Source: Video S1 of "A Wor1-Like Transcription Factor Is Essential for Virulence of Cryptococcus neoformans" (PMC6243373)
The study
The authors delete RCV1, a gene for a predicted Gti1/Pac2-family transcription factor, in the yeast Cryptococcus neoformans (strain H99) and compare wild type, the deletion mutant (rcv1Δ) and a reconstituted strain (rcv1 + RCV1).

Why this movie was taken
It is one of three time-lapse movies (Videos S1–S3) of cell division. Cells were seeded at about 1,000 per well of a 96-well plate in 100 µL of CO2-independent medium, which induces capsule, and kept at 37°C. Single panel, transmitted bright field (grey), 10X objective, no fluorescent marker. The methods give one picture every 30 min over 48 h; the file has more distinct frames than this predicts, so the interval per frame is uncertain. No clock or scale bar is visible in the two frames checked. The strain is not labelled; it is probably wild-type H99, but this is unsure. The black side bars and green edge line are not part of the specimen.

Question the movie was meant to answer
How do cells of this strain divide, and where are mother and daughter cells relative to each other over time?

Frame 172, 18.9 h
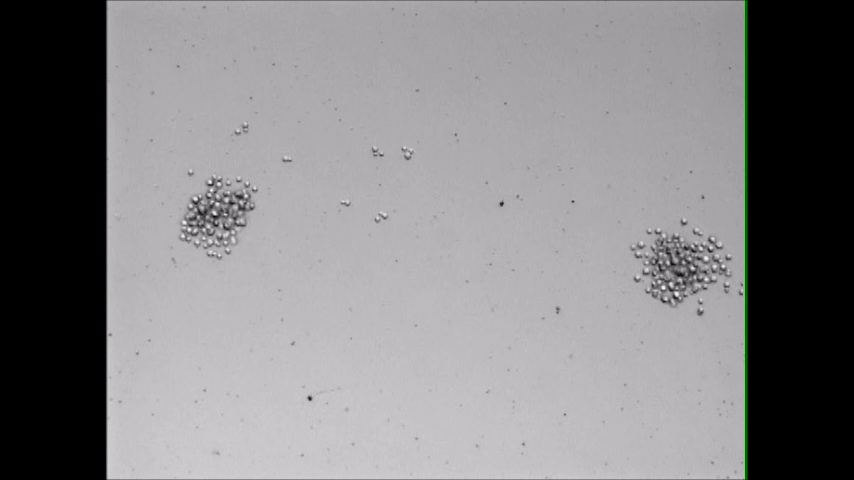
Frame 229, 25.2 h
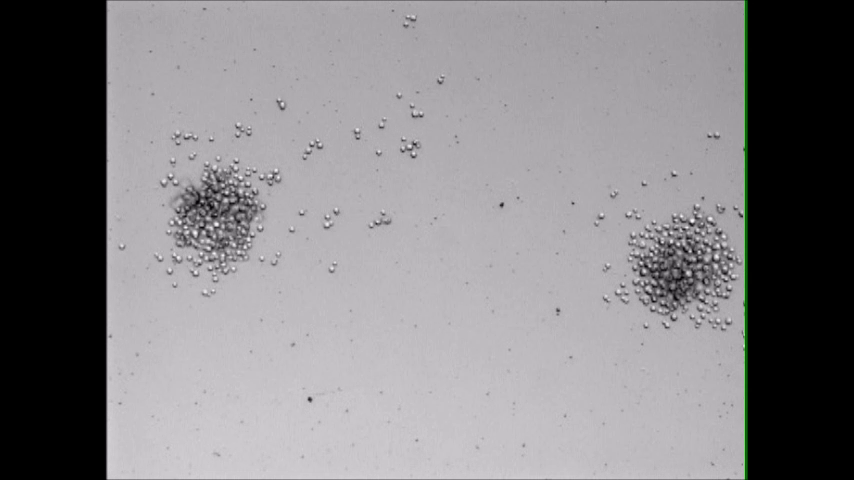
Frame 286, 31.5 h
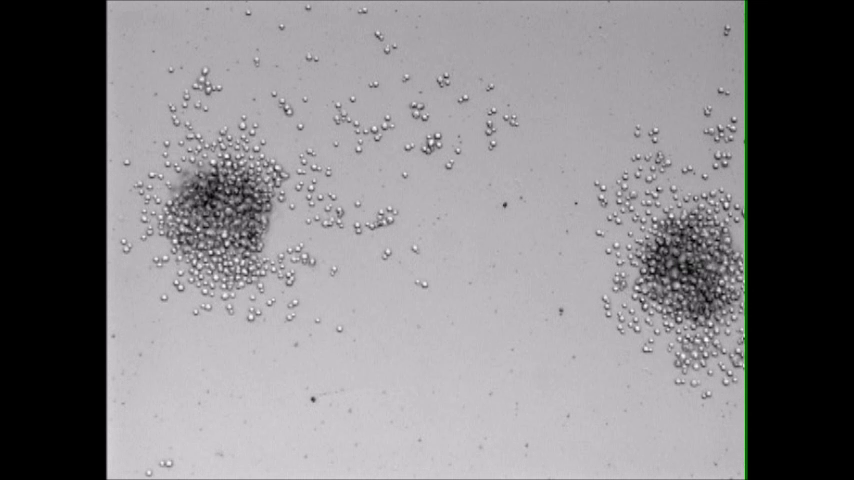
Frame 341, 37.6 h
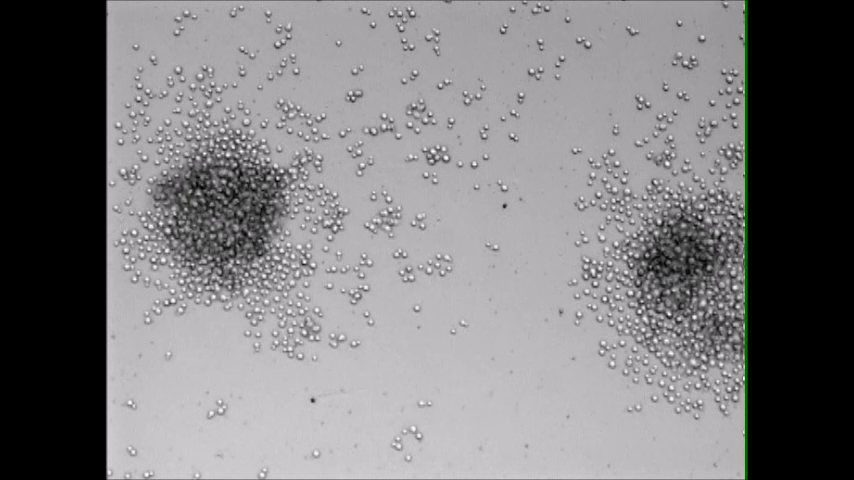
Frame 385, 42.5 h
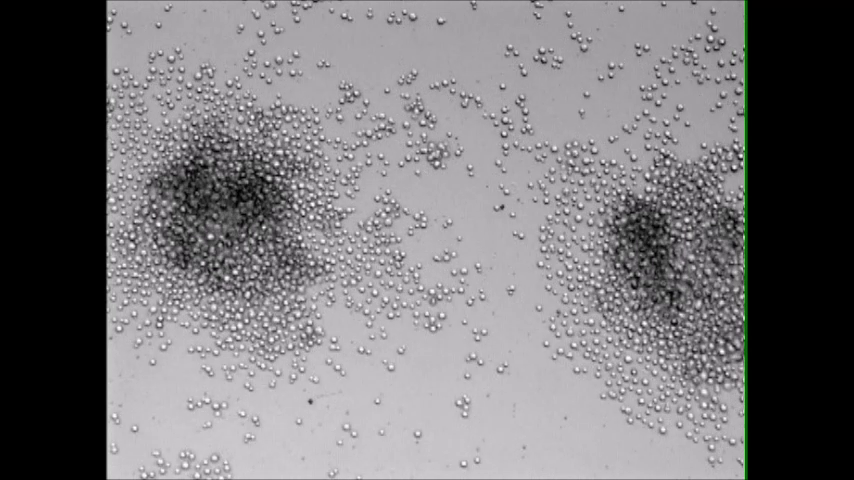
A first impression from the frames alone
Sudden release of many cells from a mound, like a small avalanche. Seen: a sparse fringe becomes a crowded clump of roughly 20 cells between one picture and the next at about 29.5 h, and a patch of several dozen builds beside the other colony by 34.5 h. Inference: budding cannot supply these numbers so quickly, so stacked cells probably slid down together after the pile passed a stability limit. Colony spreading would then be partly intermittent and mechanical rather than steady. The cause is uncertain because height is not measured and a jolt to the plate is possible.

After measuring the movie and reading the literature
One yeast mound suddenly sheds a clump
In one of the two yeast mounds in this movie, a stacked group of about 25 cells appeared beside the mound between two pictures just as the neighbouring part of the mound thinned, with no sign of a jolt to the plate.

What speaks against the claim comes first. The sudden release is clear in only one of the two mounds, once. Height was not measured, the motion itself falls between pictures, the strain is unlabelled, and no movie is a negative control.

Cryptococcus cells grow here into two mounds ringed by loose cells. The file shows every picture three times, so there are about 144 pictures and the clock is uncertain. Between frames 266 and 269, one picture to the next, a crowded, overlapping group appears at the lower edge of the right mound. Countable cells in the apron go from 27 to 53 and stay at 50 or more for four pictures. In the same step the adjacent lower lobe of the core pales and stays pale, while the upper core does not change. A detector that pairs gain outside the core with nearby core loss ranks this step first of 44 (13.4 MAD). Three other steps pass 5 MAD; two of them lie by the cropped frame edge and the third, frame 287, is a slump of the core itself. Budding would supply about two cells, by inference from the increase of loose cells.

The left mound passes the threshold in 1 of 44 steps, away from the lower flank. Its lower-right patch builds up over many pictures. One sharper step, into frame 293, consists of separate cells, and its pairing with core loss falls just short of threshold. The "patch of several dozen" is mostly accumulation.

No jolt is visible in the whole field or in loose cells elsewhere. A local slump or shedding of stacked cells is the best account, at about 70%. Gravity and a stability limit are untested. So is cohesion: the group could not be tracked as an intact piece. Apparent gain is about twice apparent loss, so some cells from above or from outside the frame remain possible.

Other movies show sudden shifts of lobes (Video 3 into 224; Video 2 into 116 and 287), but these are not the same as a flank release, and the two main Video 3 mounds give only weak paired signals.

The source paper reports "sporadic release of grouped cells" for the deletion mutant, contrasted with solitary drift in wild type; its Figures 3, S3 and S4 are end-point pictures. A biofilm study in the same species says cells may detach as microcolonies or singly. What remains is one timed grouped release in a movie that does not look like the mutant: a small new case of known behaviour. Faster imaging with confocal stacks in labelled strains would test it.

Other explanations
(1) Local fluid drift carrying a loosened group, about 15%. For: cells drift away in this well; events in the right colony go mainly to the lower right, as would happen with a flow or tilt. Against: loose cells elsewhere moved as usual. Neighbours right beside the clump shifted, but matches were ambiguous (satellite clump +13 px right at match 0.31; a pair -20 px left at 0.79, possibly a confusion with another pair), so this does not decide.
(2) Cells settling from above or entering from outside the cropped edge, about 9%. For: gain exceeds loss; colony cut by the edge. Against: neighbouring core lobe thins in the same step.
(3) Plate jolt, about 5%. Against: no shift of field, loose cells or other colony. A jolt that returns exactly is not excluded.
(4) Budding burst or splice/focus artefact, about 1%: too many cells; regular picture spacing and a still background.

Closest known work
PMC5742216 (passages opened) is nearest outside the source: C. neoformans biofilm time-lapse, stating that after maturation cells 'may detach as microcolonies or as isolated planktonic cells'. Same: grouped detachment in this species. Differs: surface-attached biofilm; the passages read describe no one-picture gain and loss beside a mound.
PMC6243373 (source, passages opened): same movies; sporadic grouped release in the mutant. Left as new: one timed, localised release in a movie that does not look like the mutant.
PMC4309424 (snowflake yeast), PMC6222054 (Cryptococcus buoyancy), PMC8222271 (creeping sandpiles): search listings only, not opened, background.

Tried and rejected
Release in both colonies: rejected, the left lower flank is mostly gradual. Jolt: none seen. Cohesive lump that stays intact: proposed from appearance, not supported by pattern tracking. Neighbours pushed apart by the arriving mass: matches ambiguous, not used. Occupancy step alone: not specific. Conserved darkness: fails, gain is about twice loss. Correlation of gain and loss over all steps (0.82): not used, ordinary rearrangement gives it too. Detector on the small Video 3 lobe: background near zero (MAD 0.1), so its large z values mean little. Several dark specks first tracked near the colony were parts of cells and were dropped. Searches on yeast piles, jamming, avalanches and angle of repose gave no yeast-mound match.

